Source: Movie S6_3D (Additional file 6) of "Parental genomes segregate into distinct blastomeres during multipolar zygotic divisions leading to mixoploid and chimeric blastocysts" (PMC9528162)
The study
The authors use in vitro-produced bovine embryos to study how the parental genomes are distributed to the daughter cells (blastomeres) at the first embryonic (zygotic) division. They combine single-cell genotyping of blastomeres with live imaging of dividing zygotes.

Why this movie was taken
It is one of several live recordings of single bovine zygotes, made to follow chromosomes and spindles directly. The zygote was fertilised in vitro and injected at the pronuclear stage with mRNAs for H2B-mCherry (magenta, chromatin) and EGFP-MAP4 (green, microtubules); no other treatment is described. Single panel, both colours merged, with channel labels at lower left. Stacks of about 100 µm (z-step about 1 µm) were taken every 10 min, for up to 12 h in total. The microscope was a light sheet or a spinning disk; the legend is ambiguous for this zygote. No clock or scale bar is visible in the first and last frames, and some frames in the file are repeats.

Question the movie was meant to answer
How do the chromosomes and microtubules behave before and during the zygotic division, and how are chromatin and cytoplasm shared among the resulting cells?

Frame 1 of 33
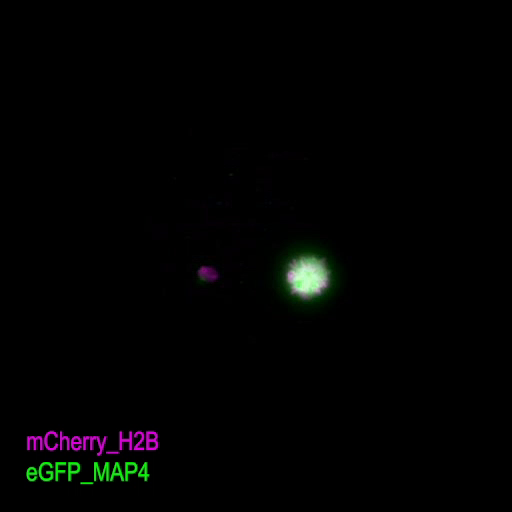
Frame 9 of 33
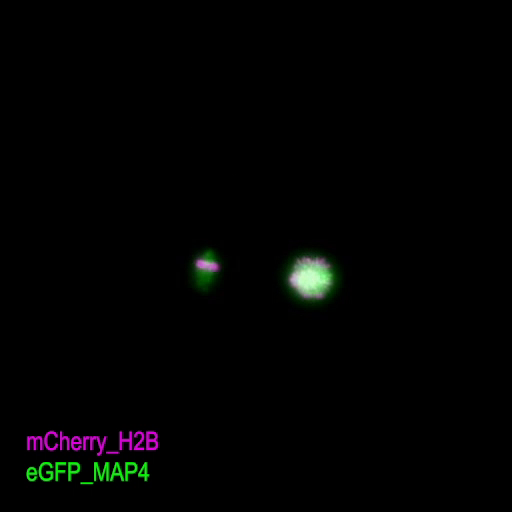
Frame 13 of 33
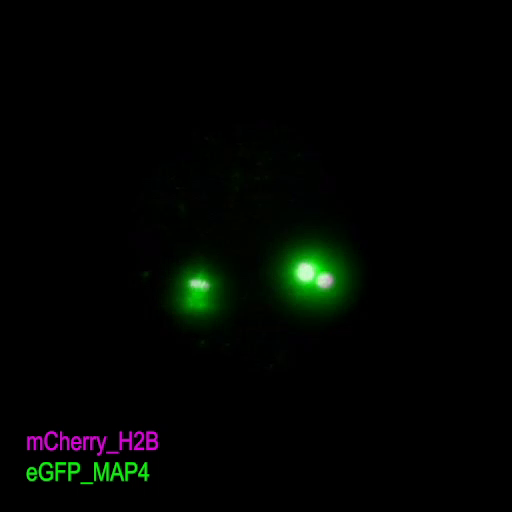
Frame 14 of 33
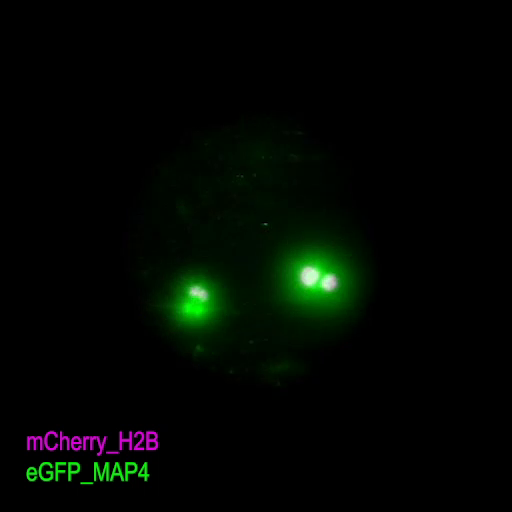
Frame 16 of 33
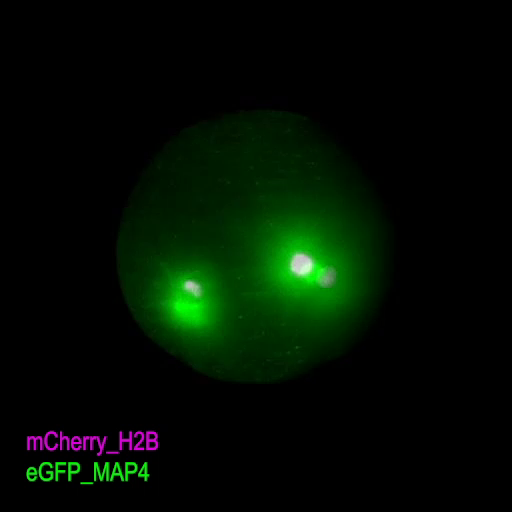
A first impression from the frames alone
The small set may be an extra or unreplicated genome rather than one of two equal parental sets. Seen: the small plate at frames 9-10 is only a little over half as wide as the large disc, and its first MAP4 is a single faint spot on one flank. Two replicated parental sets of similar size should give similar plates. Established knowledge: in cattle the sperm brings the centriole, and polyspermy is a recognised problem of in vitro fertilisation. Inference: the large disc could already hold both parental genomes while the small set is a supernumerary sperm genome with its own centrosome, or retained maternal chromatin. An unreplicated set would also explain the late spindle and the absent split. Histone made from mRNA injected at the pronuclear stage should mark mainly chromatin sharing that cytoplasm, which argues against an already sealed-off polar body.

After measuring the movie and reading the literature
Small chromosome set is an extra parental genome
The small chromosome group in this one dividing cow egg is, as the authors already report, a third and late parental genome beside a spindle that holds the usual two; whether it had copied its DNA cannot be read from this movie.

A cow egg fertilised by more than one sperm can carry three pronuclei. The first reader noticed that one of two chromosome groups here is small and late, and proposed an extra genome, perhaps one that had not copied its DNA. DNA content, pronuclear count, haplotype and centrosomes cannot be tested in this file.

The size difference is real in this one zygote. At frames 9-10 the small plate is about 24 px long and the large disc about 39 px, ratio 0.60-0.63. Microtubule signal starts as one focus on the lower flank, and the opposite pole appears from frame 7. The small plate never splits, while the large disc divides.

The only other three-pronuclear zygote, S7, shows the same kind of difference: its one-genome plate is about three quarters as long as the two-genome plate, although its small set does divide. The two-pronuclear zygotes S3 and S4 show one joint plate; S5 has two separate spindles. A large set of two genomes and a small set of one is the simplest reading. A sealed polar body is very unlikely, because the set builds a bipolar spindle and becomes a growing nucleus in its own cell.

The paper already says this. Fig. 3D labels the small set PN3; text and legend describe a three-pronuclear zygote with a lagging mono-parental spindle, 50 min late, whose genome is extruded without anaphase. It later calls it the additional paternal genome. The zygote was not genotyped; 21 of 25 genotyped embryos had distinct paternal haplotypes and one an extra maternal genome.

Replication is undecided. Against an unreplicated set: H2B brightness relative to the large set (0.17) overlaps that of the replicated set in S7 (0.16-0.30), and H2B more than doubles here before anaphase, so it measures DNA poorly; delay alone can explain the missing split, as the authors propose. For it: the plate is relatively smaller than in S7, and the unsplit nucleus settles at about 0.59 of the area of a biparental daughter (0.49-0.64 by threshold), even after correcting for a lag of 20-40 min. Divided one-genome nuclei in S7 give 0.53 and 0.67. Smaller cytoplasm could do the same. The authors infer unreplicated extra genomes in other embryos (E05, E06, Fig. 5A), so the idea is theirs too.

Verdict: observation confirmed; extra-genome reading supported and already published; unreplicated reading undecided. Depth-corrected H2B of the final nuclei in the raw stacks, or an EdU pulse with centrosome staining in such zygotes, would decide it.

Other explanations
1) Retained maternal set from a failed meiotic division as the third genome: about 8%. For: one maternal extra in the paper (E04); PN3 not genotyped. Against: 1 maternal against 21 of 25 embryos with distinct paternal haplotypes; one-sided first focus. 2) One of only two parental genomes, unreplicated or unequal: about 4%. Against: the authors count three pronuclei; S7 fits. I cannot recount. 3) Small accessory pronucleus of lagging maternal chromosomes, as in human 2.1PN zygotes (PMC9126567): about 2%. Against: plate more than half as wide as the two-genome disc. 4) Sealed-off polar body: about 1%. Against: it builds a bipolar spindle, gains H2B, and becomes a nucleus that grows from 148 to 1099 px (frames 16-33) in its own blastomere. On replication: 5) replicated but late and under-decondensed set, about 60%, closest to the authors' wording. Against: plate and nucleus sizes above.

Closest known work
PMC9528162 (source, opened): same zygote, same conclusion that the small set is a third genome; it also infers unreplicated extra genomes in other embryos. Left as new: nothing on the extra genome; only an undecided lean that this particular set was unreplicated. PMC8563290 (opened at passages): distant dual spindles and asynchronous envelope breakdown in bovine zygotes, including single-centrosome spindles; polyspermic zygotes were excluded in the fixed work and live delays were 2.5-7.5 min, not 50 min. PMC9126567 (opened at passages): human zygotes with a small extra pronucleus attributed to lagging maternal chromosomes; another origin for a small third set. PMC3576397 (abstract opening only): damaged mouse sperm delay paternal DNA replication; a possible cause of lateness, untested here.

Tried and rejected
Summed H2B as a DNA measure: rejected, since the small set rises about 2.4-fold before anaphase while the large one is flat, and the replicated set in S7 gives a similar ratio. S5 as an equal-genome or unsplit-set control: unusable; plates are oblique, dim or full of MAP4, and its late nuclei (lower cell 55-61 x 36-46 px; the touching pair could not be separated) cannot be assigned to split or unsplit sets. Daughter masses at frames 13-14 against the small plate: similar lengths (17-20 and 19 px), thickness unknown. Membrane round the small set in the first frame: nothing visible in the black background, so neither seen nor excluded. Time-lag explanation of the small final nucleus: tested, shifts of 20-40 min do not change the ratio, but less cytoplasm remains a confound, because cell size also sets nuclear size (PMC4913252, abstract only).

